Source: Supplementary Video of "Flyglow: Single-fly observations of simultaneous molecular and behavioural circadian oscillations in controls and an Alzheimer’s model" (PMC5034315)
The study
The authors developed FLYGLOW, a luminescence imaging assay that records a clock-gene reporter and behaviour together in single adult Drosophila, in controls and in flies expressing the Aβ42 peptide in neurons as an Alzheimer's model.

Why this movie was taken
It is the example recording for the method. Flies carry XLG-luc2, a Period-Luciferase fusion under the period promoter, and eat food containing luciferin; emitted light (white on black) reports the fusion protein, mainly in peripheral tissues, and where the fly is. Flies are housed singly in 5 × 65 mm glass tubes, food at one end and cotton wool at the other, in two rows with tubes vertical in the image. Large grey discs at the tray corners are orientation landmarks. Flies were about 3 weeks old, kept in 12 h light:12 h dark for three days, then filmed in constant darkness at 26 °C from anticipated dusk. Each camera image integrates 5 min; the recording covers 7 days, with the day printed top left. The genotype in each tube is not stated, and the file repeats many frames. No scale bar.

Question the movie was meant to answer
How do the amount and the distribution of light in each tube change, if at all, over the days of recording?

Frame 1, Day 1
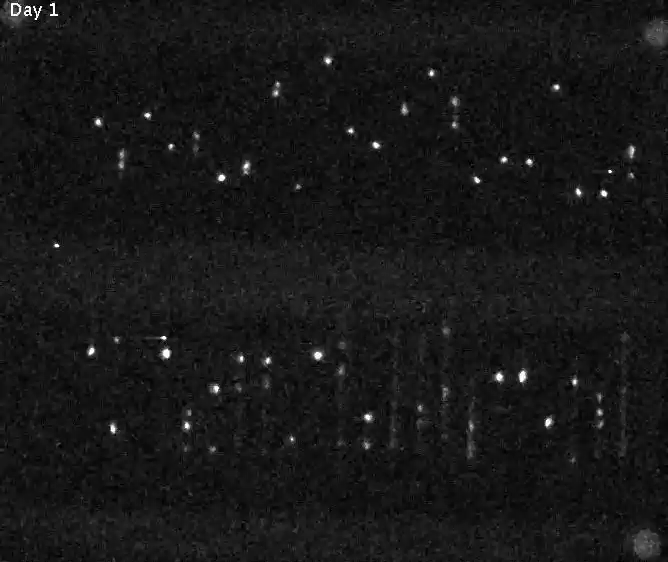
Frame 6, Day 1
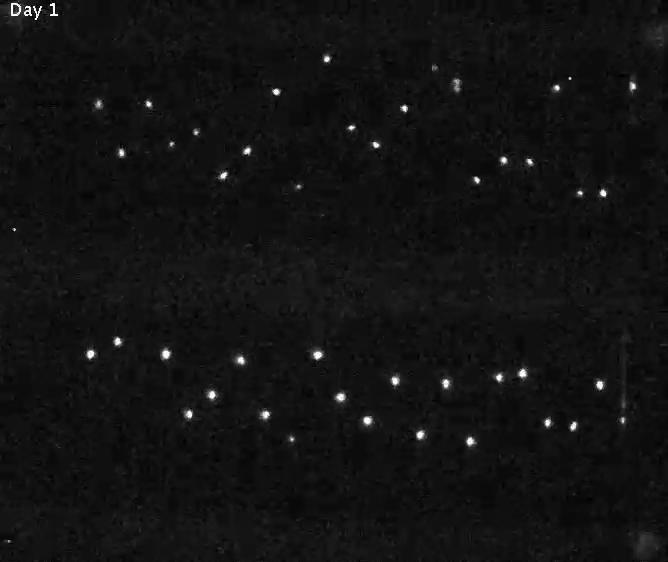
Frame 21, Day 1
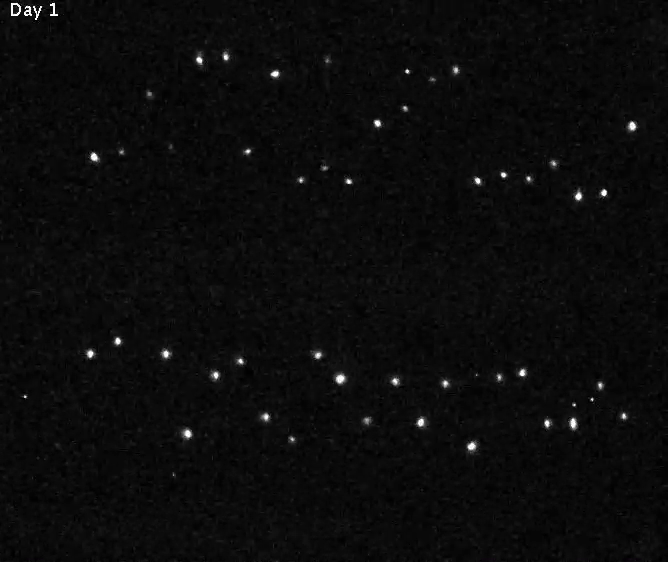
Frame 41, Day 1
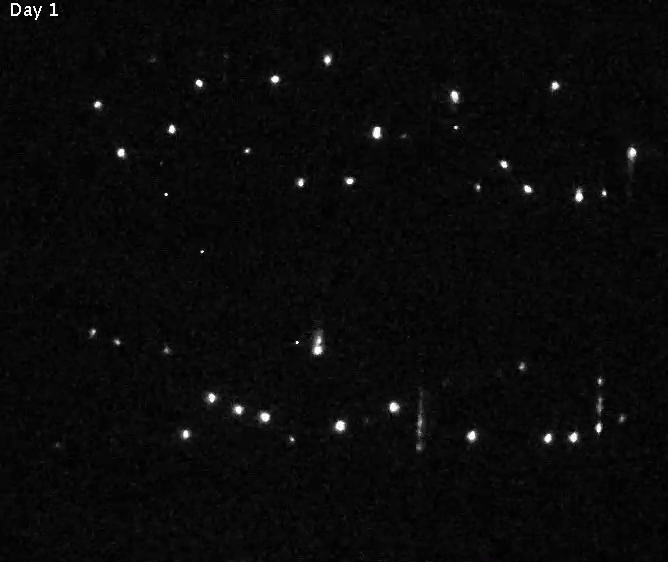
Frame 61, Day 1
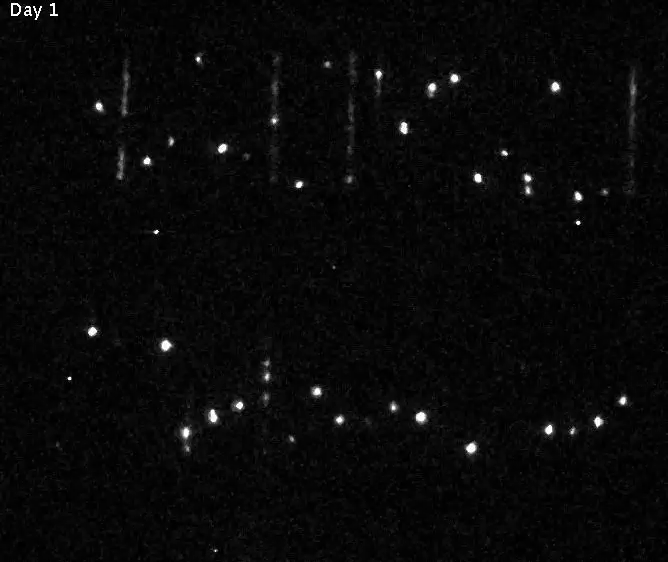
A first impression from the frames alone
The light rhythm runs ahead of the walking rhythm. Frames, as measured in earlier notes: lower-row evening walking peaks recur about 23.4 h apart, while light peaks recur only about 22 h apart and move from after anticipated dusk to before it. Under one clock the two should keep a fixed phase. Inference: either peripheral PER-luciferase cells free-run faster than the pacemaker, a real internal desynchrony, or luciferin loss and evening feeding progressively reshape the light so its peak merely appears to advance. A transient in the first two days, rather than a constant short period, would also fit.

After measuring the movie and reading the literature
Glow rhythm runs short; flies dim while resting
Averaged over the flies, the glow peaks earlier relative to walking as the week goes on, mostly in the first two days, and because most flies dim when they keep still and brighten after they move, whatever the time of day, the glow cannot be read as a pure body-clock signal running faster than behaviour.

What went against me comes first. I had argued that visits to the food end brighten the flies. With real light required at the visit, that holds in only 10/22 upper and 11/20 lower flies after 40 h, no better than visits to the wool end. Meals are not visible, and no constitutive luciferase was filmed, so the cause of the shift is untested. Nor does the shift hold reliably fly by fly: the lag shrinks in 13/22 and 12/20 flies.

What remains? In the row averages, light fits about 22 h over the week and walking about 23.7-24 h, with bootstrap intervals excluding zero. Where both signals are rhythmic, light is the shorter in 17/17 lower and 6/6 upper flies; most upper flies could not be scored. The difference is not a steady drift. Light follows evening walking by roughly 8-9 h on day 2 (lower-row value ambiguous), 3 h a cycle later, and 1-4 h after that. After 48 h light is shorter in 13/15 lower but 4/6 upper flies; from 84 h no row difference is detectable; autocorrelation gives smaller or no gaps.

The light is also not a pure clock readout. From equal starting brightness, still flies dim more in the next hour than moving ones, in 16/18 upper and 19/20 lower flies after 48 h, and do so both in early night and at other phases. After an hour's stillness, moving is followed by brightening relative to staying in 16/20 and 18/20 flies. Frame strips show it, with 8-bit clipping exaggerating the depth. Late in the week a pool filled by movement tracks average light (r 0.71, 0.81); in the first 36 h it does not. I infer that activity-dependent light, plausibly luciferin intake, increasingly shapes the average peak. A direct effect of rest on the reaction, or a true clock transient after lights-off, is not excluded, and dimming at rest exists from the first hours.

The paper already states that light periods are shorter than locomotor periods (Fig. 6B) and its Fig. 5A plots the early shrinking gap. It regards luciferin as sufficient during sleep. Known elsewhere: feeding as a possible confound, argued not to be the main cause; luciferin-dependent phase in cultured cells; and a fly light period equal to behaviour. Claims here cover 42 flies in one recording, genotypes unlabelled. Internal desynchrony is unlikely but not excluded.

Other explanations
1. Genuine faster peripheral clock, about 0.15. For: light shorter in 13/15 scorable lower flies after 48 h. Against: 4/6 in the upper row, no gap from 84 h, lag close to flat after cycle 2-3, no lower-row gap by autocorrelation; another fly reporter gives 23.57 h, matching behaviour.

2. Real peripheral phase transient after LD to DD, same period, about 0.2. For: most of the change is between cycles 1 and 2. Against: nothing decisive; it does not explain dimming at rest, but both can hold.

3. Handling or luciferin loading in the first day, about 0.1, not separable from 2. Flies had three days in the tubes before recording.

4. Display or pipeline artefact, about 0.1 (8-bit, 255 clip, background 0 by about 25 h). Against: rest-only light gives similar peaks in the later cycles, and raised floors leave first peaks at 29-30 h and later ones within about 3 h. Clipping exaggerates fading.

5. For the dimming itself: a direct effect of rest on the reaction (oxygen, ATP, posture) rather than luciferin use. Not tested; no evidence either way.

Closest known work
PMC5034315 (source, opened): nearest; already states the shorter light period. Left as new: the early, mostly one-off change in lag in the average, and phase-independent dimming at rest.

PMC3471920 (passages opened): fly CRE- and NF-kB-luciferase; names circadian feeding as a possible confound, finds 2.5-4 h half-life after luciferin removal, and finds rhythms persisting without luciferin, which counts against feeding as sole cause. Differs: no per-fly movement.

PMC5117186 (passages opened): luciferin concentration alters apparent PER2::LUC amplitude and phase in cultured fibroblasts. Differs: mammalian cells, no meals.

PMC9662830 (passages opened): LABL flies, light period 23.57 h, mirroring behaviour. Differs: no shorter light period.

PMC6194088 and PMC4731491 (passages opened): per-luc flies with 23.6-23.9 h walking; peripheral-clock review. No matching drift found in those passages.

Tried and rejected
Withdrawn: my earlier claim that food-end visits raise the light (up to 95% of upper flies). Dim flies give random positions, and the effect went to 10/22 and 11/20 when real light was required. Late wool-end arrivals had also shown rises in the first version.
Not confirmed: per-fly shrinking lag (13/22, 12/20).
Rejected: repeated decoded frames; fit bias; brightness floor as sole cause; smear loss as sole cause.
No use: the still lower spot as dead-fly control, at background by about 48 h. Raw slopes over rest bouts were noisy and prone to regression to the mean; replaced by still-versus-moving frames matched for brightness. Local harmonic phases jumped in the lower row.

